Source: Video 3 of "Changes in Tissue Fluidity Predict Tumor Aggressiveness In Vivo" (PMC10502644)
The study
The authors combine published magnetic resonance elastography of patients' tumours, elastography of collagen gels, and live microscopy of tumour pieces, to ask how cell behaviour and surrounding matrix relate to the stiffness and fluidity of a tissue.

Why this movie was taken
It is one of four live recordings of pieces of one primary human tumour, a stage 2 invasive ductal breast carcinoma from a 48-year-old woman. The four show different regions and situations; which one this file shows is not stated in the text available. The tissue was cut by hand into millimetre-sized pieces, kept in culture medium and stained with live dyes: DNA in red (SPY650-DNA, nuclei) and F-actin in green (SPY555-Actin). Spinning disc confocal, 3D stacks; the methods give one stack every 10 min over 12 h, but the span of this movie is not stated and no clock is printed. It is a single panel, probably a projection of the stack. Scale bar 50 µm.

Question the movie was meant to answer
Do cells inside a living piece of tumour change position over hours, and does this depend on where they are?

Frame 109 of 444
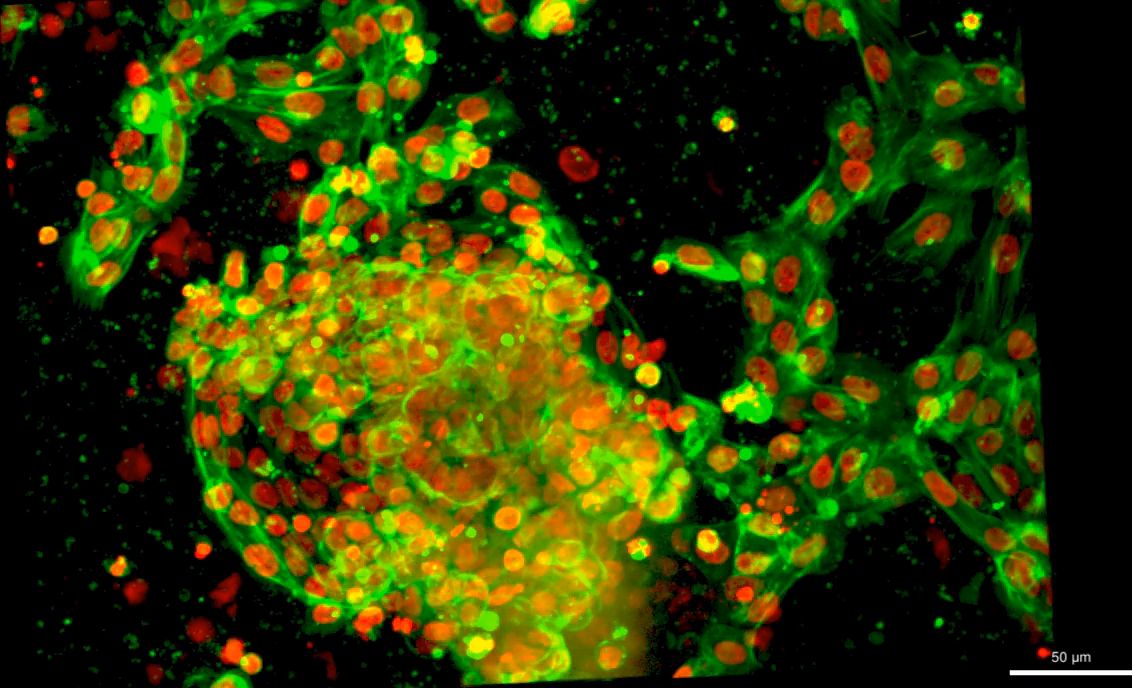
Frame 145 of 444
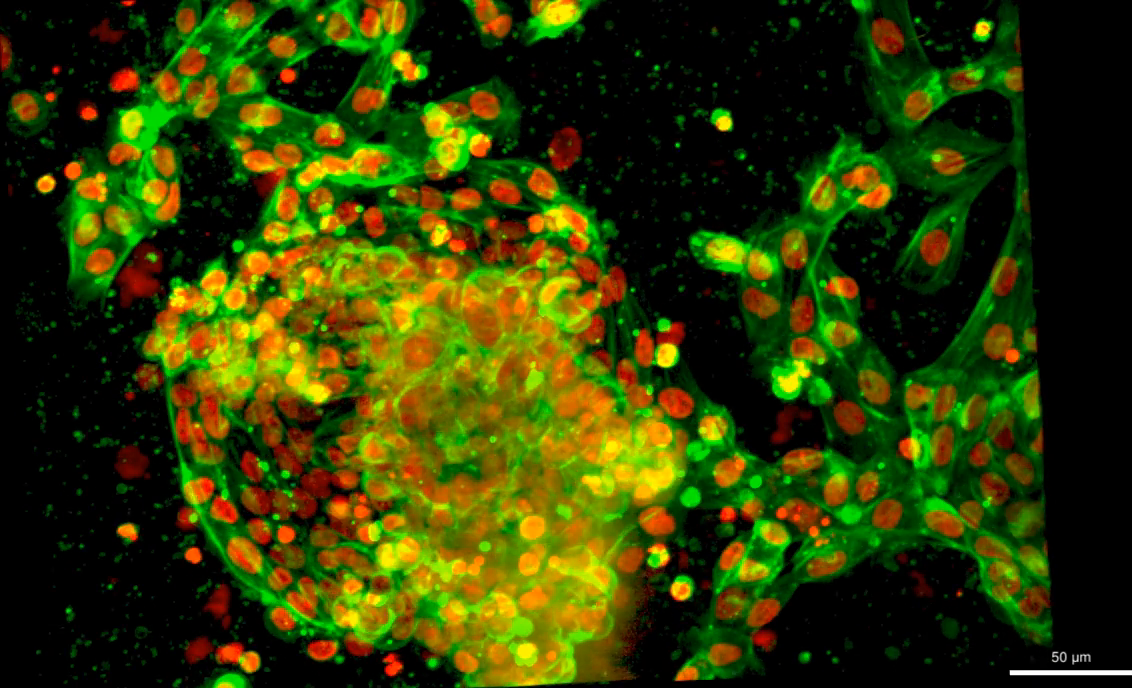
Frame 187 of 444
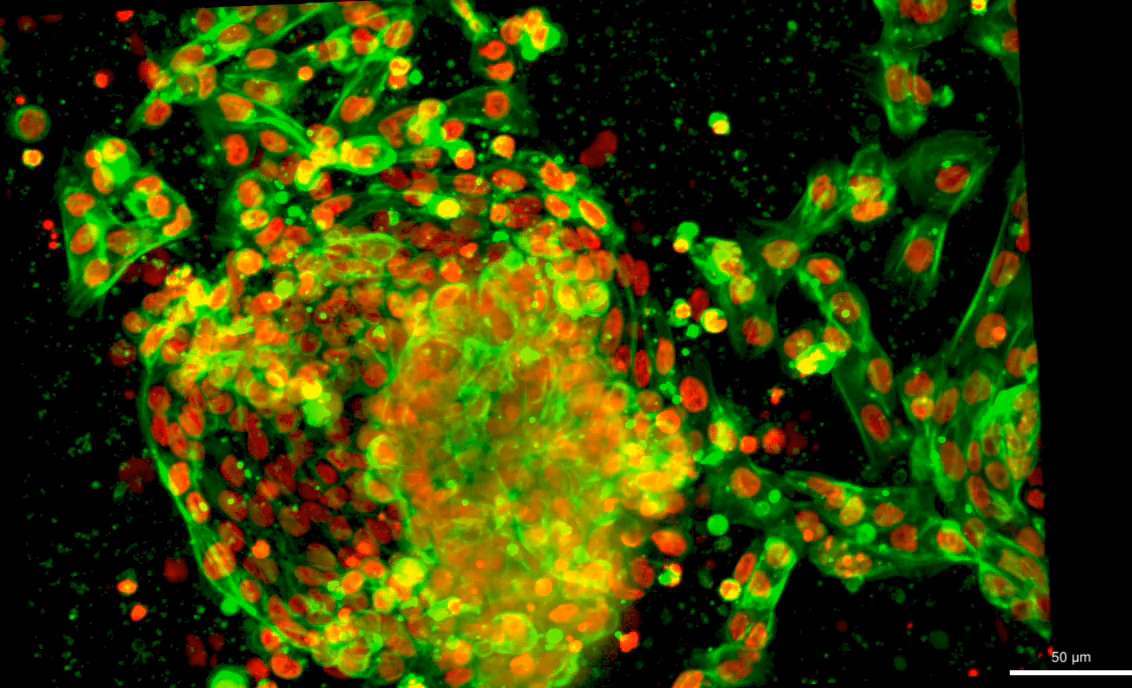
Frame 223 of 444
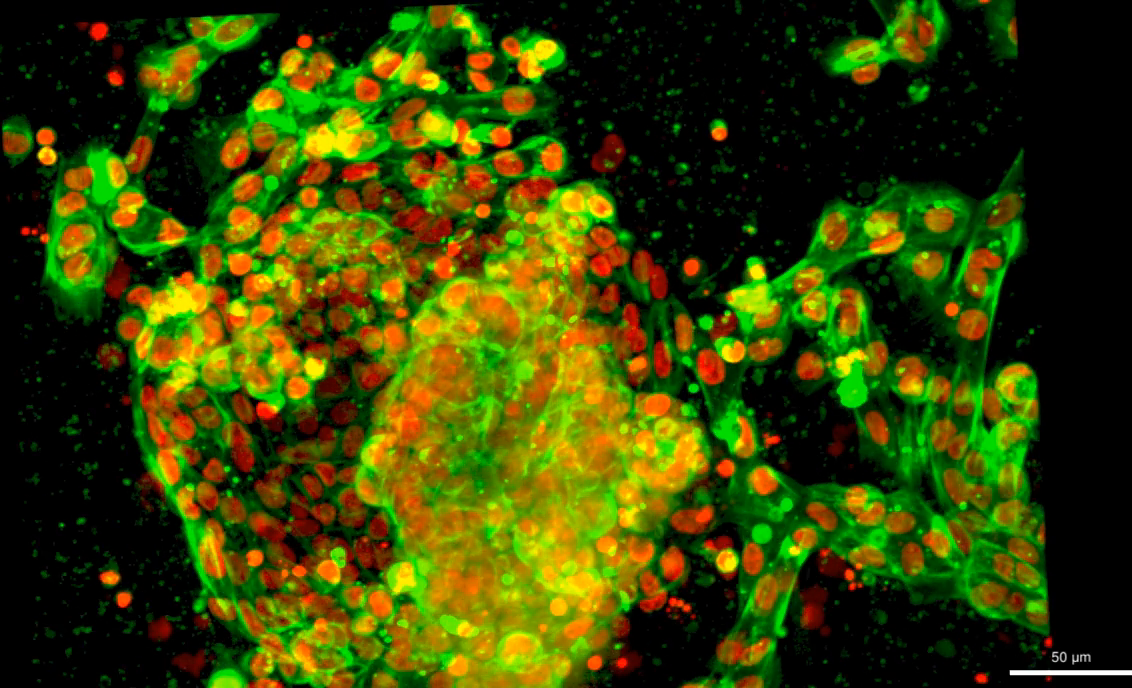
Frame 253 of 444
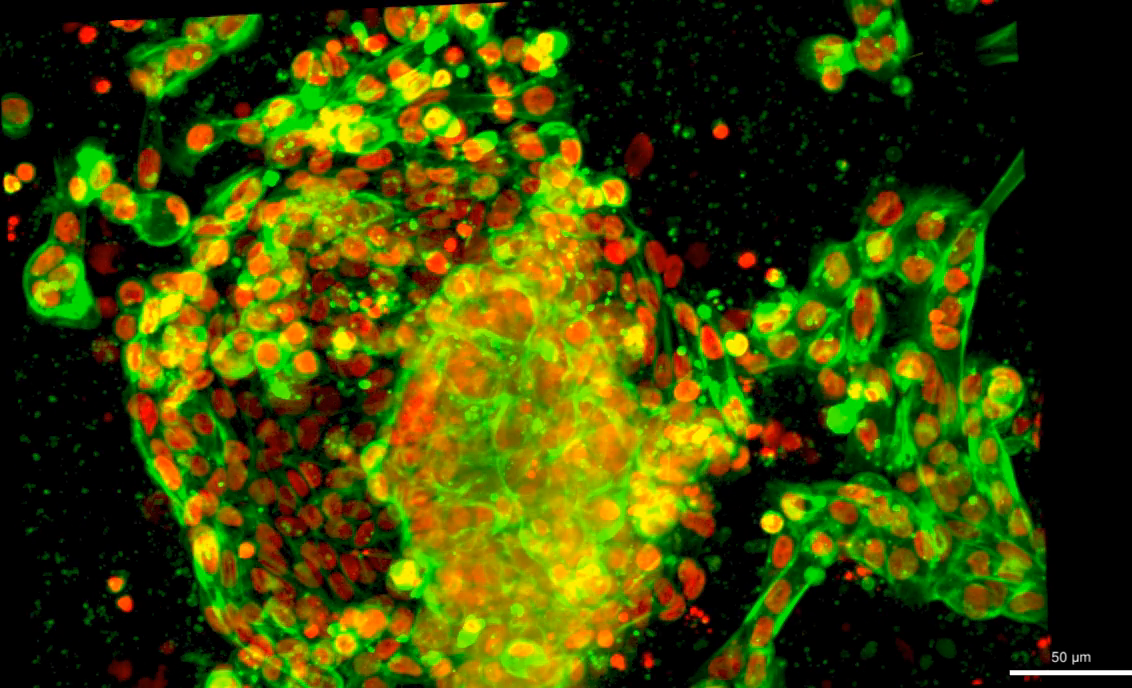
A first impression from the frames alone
The mass separates into a compact, smooth-edged core and a thin cell film, resembling active wetting with a precursor layer. Frames show an initially continuous mass resolving into a bright crowded core with a rounded, sharp border (clear by 223-263) and a layer of separate dim oval nuclei reaching to the outer rim. Rows of dim, elongated nuclei also appear along the opposite shoulder of the core from about 187, so the film is not confined to one side. Known: cell aggregates on adhesive substrates can spread with a precursor film when cell-substrate adhesion competes with cohesion. Inference: core and film may be two states of one population, or two sorted cell types (for example carcinoma and stromal or basal cells). Sorting in a patient fragment within hours would be notable; the notes describe the layer but not this two-sided coexistence.

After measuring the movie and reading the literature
Breast tumour clump spreads as thin cell layer
In one recording of about 12 hours, a clump from a patient's breast tumour spreads a thin layer of cells over the dish while a crowded heap stays behind; this looks like ordinary spreading, and no test here shows that two cell types sort apart.

What is not tested comes first. The movie is a projection, so height, cell type, adhesion and tension cannot be measured, and there is one fragment. The cause of the spreading and the identity of the cells stay open.

What is seen is a clump from a breast tumour spreading on the dish over 74 time points, about 12 h. A crowded heap and a thin layer of separate oval nuclei come to lie side by side, as the first reader said. The mass was not uniform at the start, however: a small window with dim nuclei behind a stretched, actin-rich rim is there at the first time point. On the left the layer grows from 4 to 82 detected nuclei by frame 316 and then stops growing. The rise survives looser and stricter cut-offs, and density stays near 6 nuclei per 1,000 µm², although touching nuclei are sometimes missed. The rim advances about 51 µm while the border of the heap hardly shifts; drift is at most about 10 µm, though two debris measures disagree in sign. Nuclei in the layer move outward at 7-9 µm/h, later about 2. A narrow band of elongated nuclei lies on the right shoulder, seen but not counted.

The word 'compact' does not hold up: the bright zone is 150 µm wide at frame 112 and 143 µm at 316, and its sharp edge owes something to brightening and saturation.

Do cells leave the heap for the layer? Of 61 tracks near the border, 6 pass into the layer and none return, but only 3 of the 61 clearly move out by themselves. Against a pure outflow, 67% of the area gained between frames 22 and 316, and 89% of that gained after 106, lay inside the earlier outline. Some of the layer was therefore probably already below and was uncovered.

Ordinary spreading with uncovering is the best reading, about 0.7. Wetting with a precursor layer describes the shape; its mechanism is not shown. Sorting has no positive evidence.

The source legend already says the cluster dissolves on the substrate with stress fibres in migrating cells. Fig. 3 and supplementary Fig. F3 do not show this scene. The nearest paper opened, by the same group, describes wetting-like spreading and smooth boundaries in patient explants; precursor films are known in breast spheroids and other aggregates. Three other movies offer no comparable bare substrate. What remains new is a set of numbers for one fragment.

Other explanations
1. Uncovering of a layer present beneath the mass. For: dim nuclei at frame 4; the 67% and 89% figures; a bright upper-left lobe clears around time points 35-42. Against as sole cause: the rim crosses bare substrate and film nuclei move outward. Sole cause about 0.2; contributor, very likely.
2. Sorting of two cell types. For: film nuclei are dim and oval, some with actin fibres; the source's histology legend notes cancer-associated fibroblasts around clusters. Against: no marker; depth and flattening can give the same look; one bright edge nucleus (264) was followed into the film by automatic label and by eye. About 0.15 as a contributor, untested.
3. Display or drift artefact. Explains some edge sharpness, not new nuclei or 51 µm of rim advance. About 0.05 as main cause.
4. Division as main source: about 0.03, not measured.

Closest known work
Nearest: PMC11078555 (opened), same group. Spheroids and patient explants, one an invasive ductal carcinoma, on collagen; describes active collective wetting like a monolayer, and explants with both smooth boundary and cell escape, which the authors attribute most likely to mixed populations. Differs: collagen gels, low magnification, 60 h.
PMC12442610 (opened): breast DCIS spheroids with cap, foot and precursor film and a peripheral actin bundle; same geometry, engineered cell line.
PMC5691206 (opened): aggregates on fibronectin with an expanding precursor film fed by cells entering from the aggregate.
PMC11908352: search hit only, not opened.
Left as new: cell-resolution numbers for one patient fragment on its culture dish; no new principle.

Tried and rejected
Fixed intensity edges failed through dye brightening and bright rim actin; replaced by a cut-off relative to the core. The core mask of a check merges core, rim and lobes; its rising area was discarded. Debris correlation above the mass and at lower right was corrupted by moving cells; the single-blob centroid changed mask size. Tracks fragment: the median film track at frame 316 began only 7 time points earlier, so no full lineages are claimed. Of 17 automatic 'core side' entries some moved little or inward; the stricter counts replaced them. Right-hand band not countable.

